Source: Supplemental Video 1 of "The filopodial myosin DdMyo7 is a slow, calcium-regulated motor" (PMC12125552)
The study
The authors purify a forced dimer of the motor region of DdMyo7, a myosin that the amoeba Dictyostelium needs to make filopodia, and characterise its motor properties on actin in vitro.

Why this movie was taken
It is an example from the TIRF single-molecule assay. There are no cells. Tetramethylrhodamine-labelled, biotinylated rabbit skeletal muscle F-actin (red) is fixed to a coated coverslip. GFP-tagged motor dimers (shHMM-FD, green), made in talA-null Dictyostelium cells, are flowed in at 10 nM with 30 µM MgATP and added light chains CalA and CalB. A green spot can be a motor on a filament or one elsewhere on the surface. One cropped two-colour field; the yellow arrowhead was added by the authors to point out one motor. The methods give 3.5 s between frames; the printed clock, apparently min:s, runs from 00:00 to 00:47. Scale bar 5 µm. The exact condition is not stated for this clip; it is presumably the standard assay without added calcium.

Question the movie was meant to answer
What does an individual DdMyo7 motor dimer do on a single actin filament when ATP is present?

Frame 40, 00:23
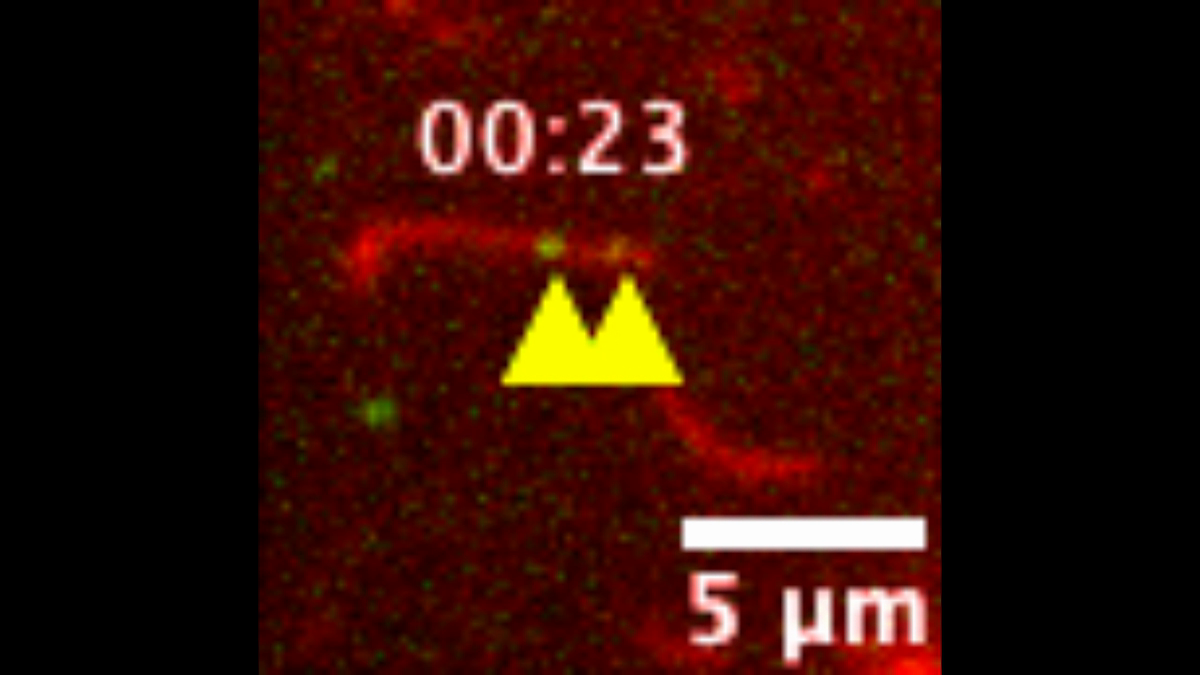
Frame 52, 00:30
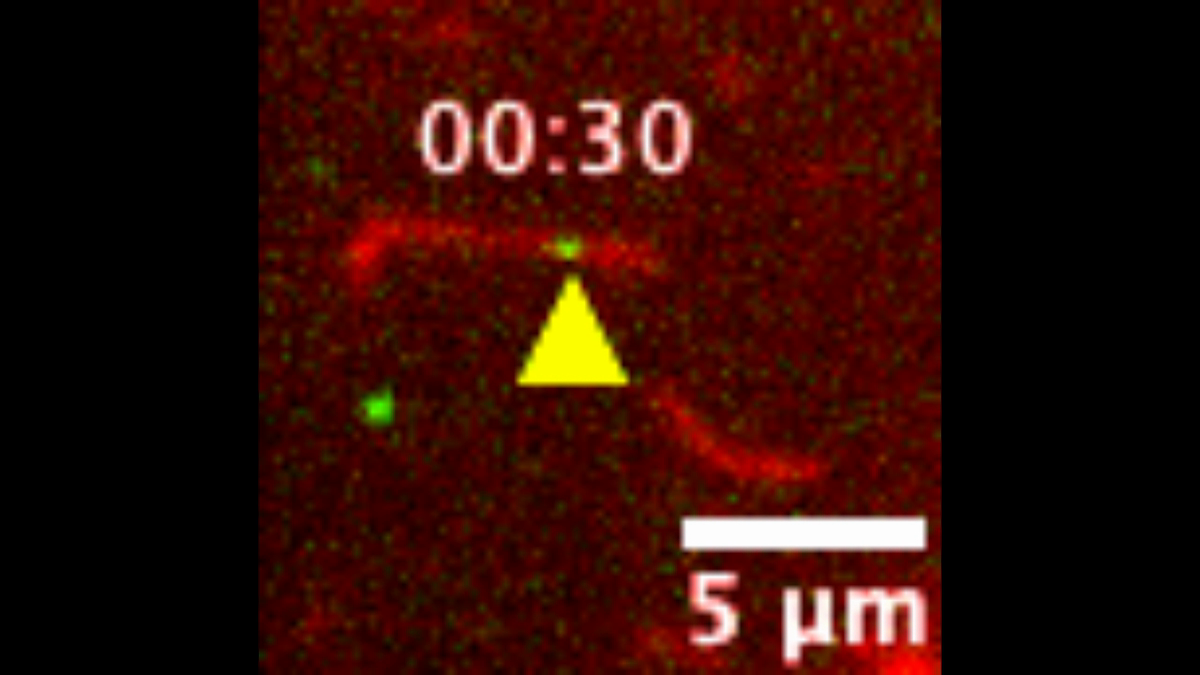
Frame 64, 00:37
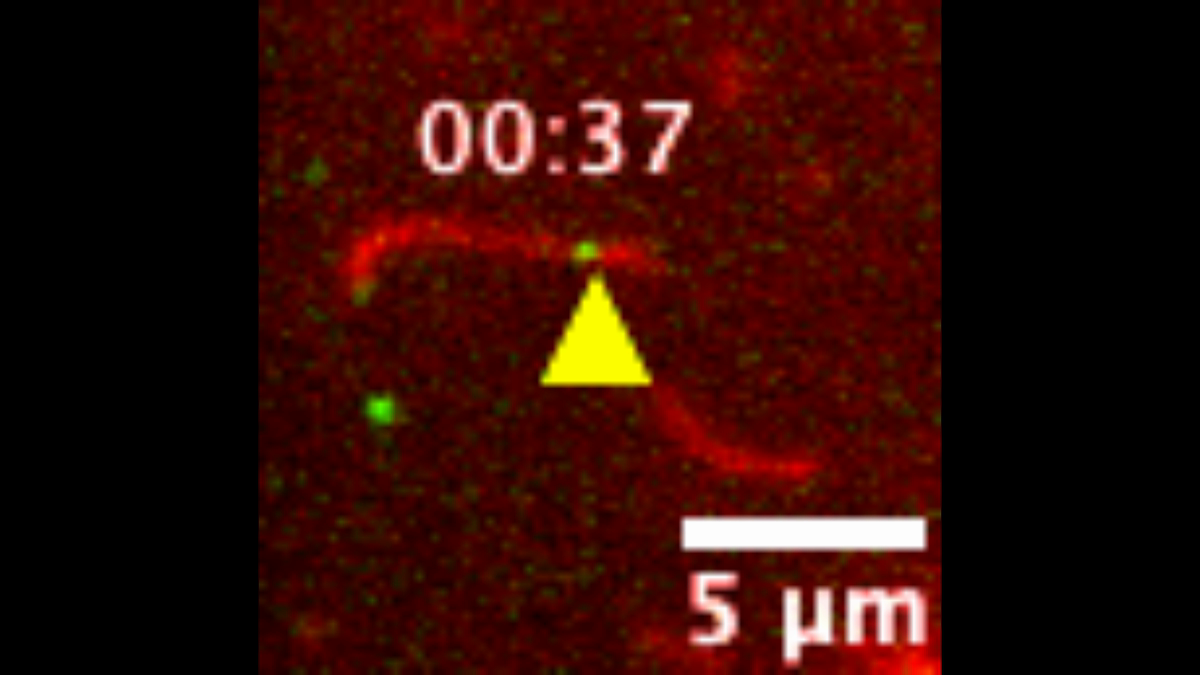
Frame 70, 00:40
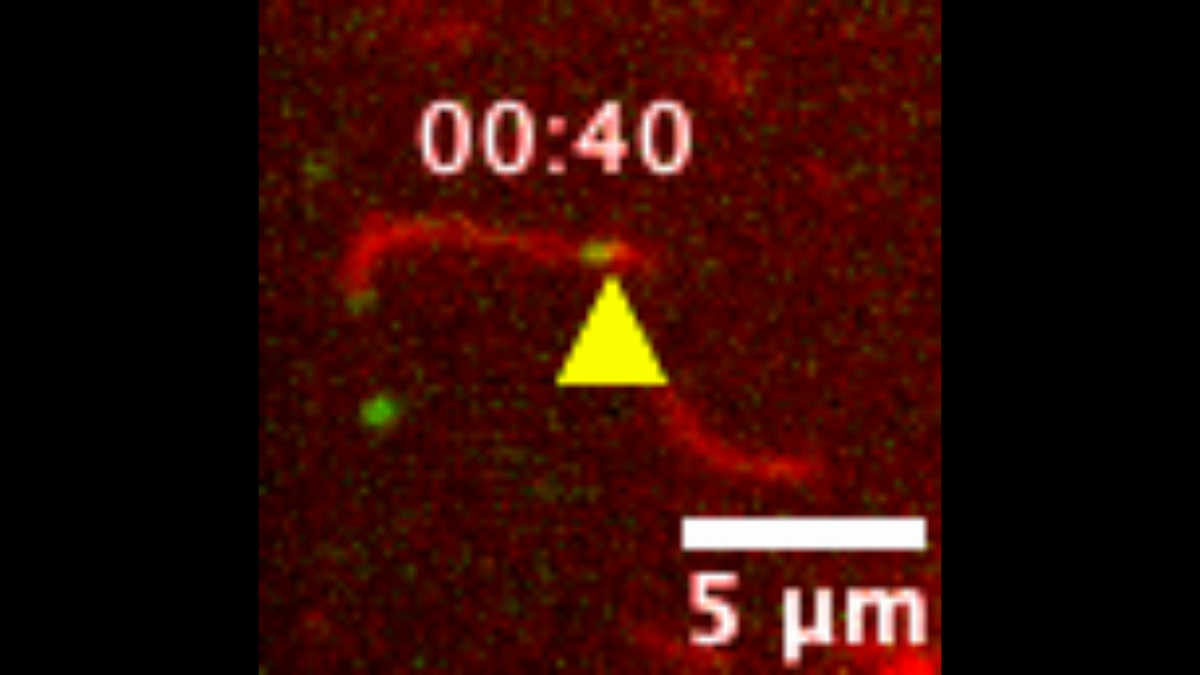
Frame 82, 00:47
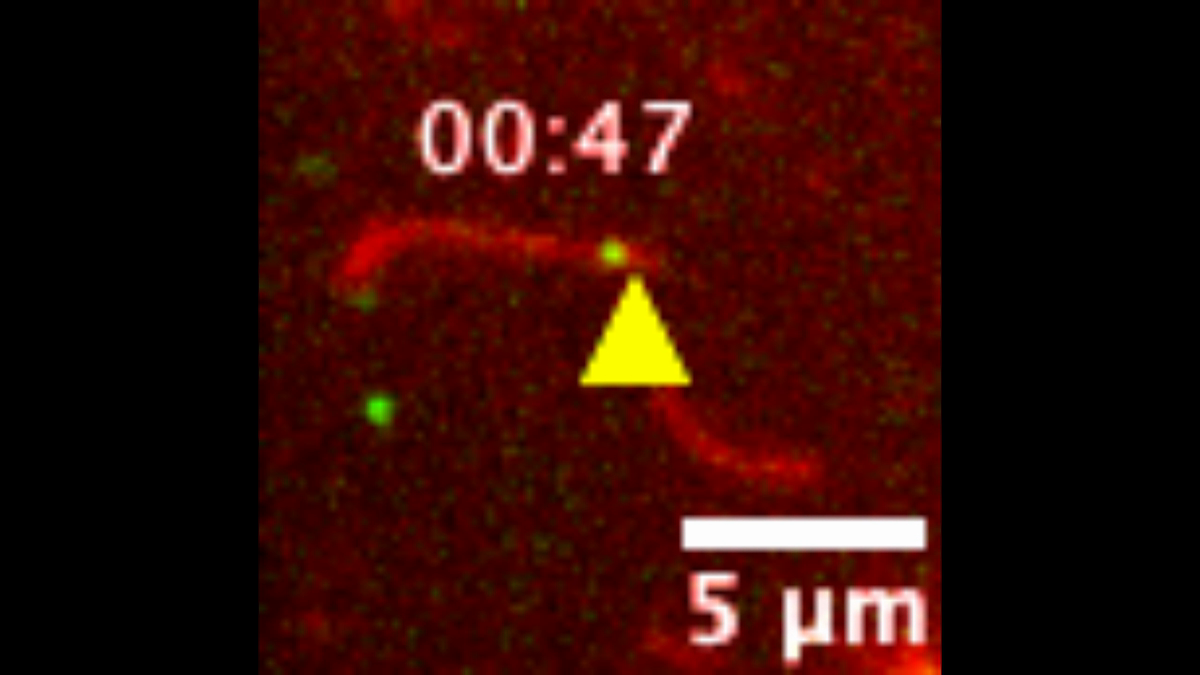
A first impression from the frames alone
An unmarked motor moves outward at the bent end, opposite to the walkers on what looks like the same filament. Seen: a GFP spot absent at 00:30 appears just inside the bent tip at 00:34 and shifts outward about 0.4 µm by 00:40, in two displacements of the same sign, at about the walkers' pace. The walkers head for the other end. Known: an actin filament has one polarity, and a myosin normally walks one way on it. Inference: the bend may be a second, overlapping filament of opposite polarity, which the thick, bright rhodamine there at several times would allow. Other options are a weakly held dimer sliding diffusively, a swinging actin tip carrying the motor, or true backward stepping. The matching pace favours ordinary walking on a differently oriented segment, but two shifts are weak evidence.

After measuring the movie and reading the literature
A motor spot moves against its two neighbours
One of three moving motor spots on what looks like one actin strand shifts about 0.4 µm the opposite way to the other two and then stops, which could be walking on a hidden second filament, but two shifts and uneven actin brightness leave the cause unproven.

The tests that would settle this finding, filament polarity marks and faster raw images, are not available, and the one available test for a hidden second filament, actin brightness, came out non-specific. What follows is therefore a confirmed observation with an open cause.

A myosin dimer reads the polarity of the filament beneath it, so motors going both ways on one strand would be surprising. Here 1 of 3 moving spots does so. The movie has 15 real timepoints. Green signal at the bent end is at background until 00:30, then 53-83 in 5 of 5 later timepoints, against a blank-glass maximum of 31. The spot moves outward by 231 and 207 nm, then parks for two intervals, with localisation error of 13-29 nm per axis. The same movie gives the two marked walkers at about 47 and 44 nm/s the other way, close to the published kymograph.

The actin tip moves at most 6 px while the spot moves 21 px, so a swinging tip is not the main cause. The spot comes to rest about 0.3 µm past the half-intensity tip, and may be on glass or a dim extension.

The bend carries nearly double the rhodamine of the filament middle in 3 of 3 time windows, as an overlap would. But in the second movie an unforked bent filament, and the unforked lower end of the forked one, brighten as much, so height above the glass is an equal explanation. The second movie does show opposed spots on 1 of 13 contours, and that one is visibly forked; those tracks are noisy.

Simulated diffusion reproduces the move-move-park pattern in at most 2.3% of runs, which favours directed motion, but I chose the criteria after seeing the track. I put walking on an oppositely oriented overlapping filament at about 0.42, passive sliding then sticking at 0.30, and true backward walking at 0.05.

Figure 4B of the paper shows this filament with the spot visible and unlabelled at 30 and 40 s. The text read does not discuss opposed movement, and speeds are plotted unsigned. Bidirectional travel of myosin 5a on mixed-polarity bundles is known, as cited in PMC3777900. The likeliest reading is ordinary; its use is a caution that strands taken as single filaments may not be.

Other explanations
1. Weakly held dimer sliding passively and then sticking at the tip or on glass: about 0.30. For: two moves share a sign half the time by chance; final rest is beside and beyond the dim tip. Against: at most 2.3% of simulated sticky-end paths reproduce the sequence, under post hoc criteria.

2. A loose or dim actin tip carrying the motor: about 0.12. For: the red end is blurred. Against: the fitted tip moves at most 6 px and returns while the spot moves 21 px and stays. An unseen dim extension is not excluded.

3. Separate binding events at neighbouring sites: about 0.10. For: brightness falls after the first frame (83 to 58). Against: a spot in each of 5 consecutive timepoints.

4. True backward processive run on one polar filament: about 0.05. For: no overlap is actually resolved. Against: 2 of 2 marked walkers go the other way; established knowledge is that a plain myosin dimer makes sustained runs one way.

5. Noise, frame repetition or whole-field drift: about 0.01. Against: checks.

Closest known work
Nearest opened: PMC3777900. Its Discussion cites Ali et al. 2013 for myosin 5a moving bidirectionally on alpha-actinin bundles of mixed polarity. Same: filament orientation sets direction. Differs: another myosin, crosslinked bundles, one molecule switching. What is left as new here is only one DdMyo7 example, and only if the overlap reading holds. Ali et al. (PMC3548028) was tried and is not in the open collection.

PMC5025751 (opened in passages): myosin X dimers take frequent backward steps on single filaments and bundles. Differs: individual steps of tens of nm, not a 0.4 µm shift.

PMC7835385 (opened in passages): Drosophila myosin-7a/M7BP moves and crosslinks overlapping filaments. Differs: filaments move; no opposed motors found in the passages read.

PMC12125552 (source, opened): displays the spot without comment.

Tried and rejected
- Drift and repeated frames as cause: rejected.
- Tip swing as the whole cause: not supported.
- Doubled rhodamine as proof of overlap: rejected after the Video 2 check showed similar brightening without a visible fork.
- Background figures in checks included annotations or walkers (max 252); redone on clean glass.
- Gaussian fits before 00:34 locked onto noise.
- Video 2 tracks 'upward 2?' (jumped to another spot) and 'a walker' (next to an arrow) discarded; 'upward 3' is mostly a single jump.
- Contours c and d in Video 2 are largely saturated and uninformative for brightness.
- Speed match as evidence: weak, from two intervals.

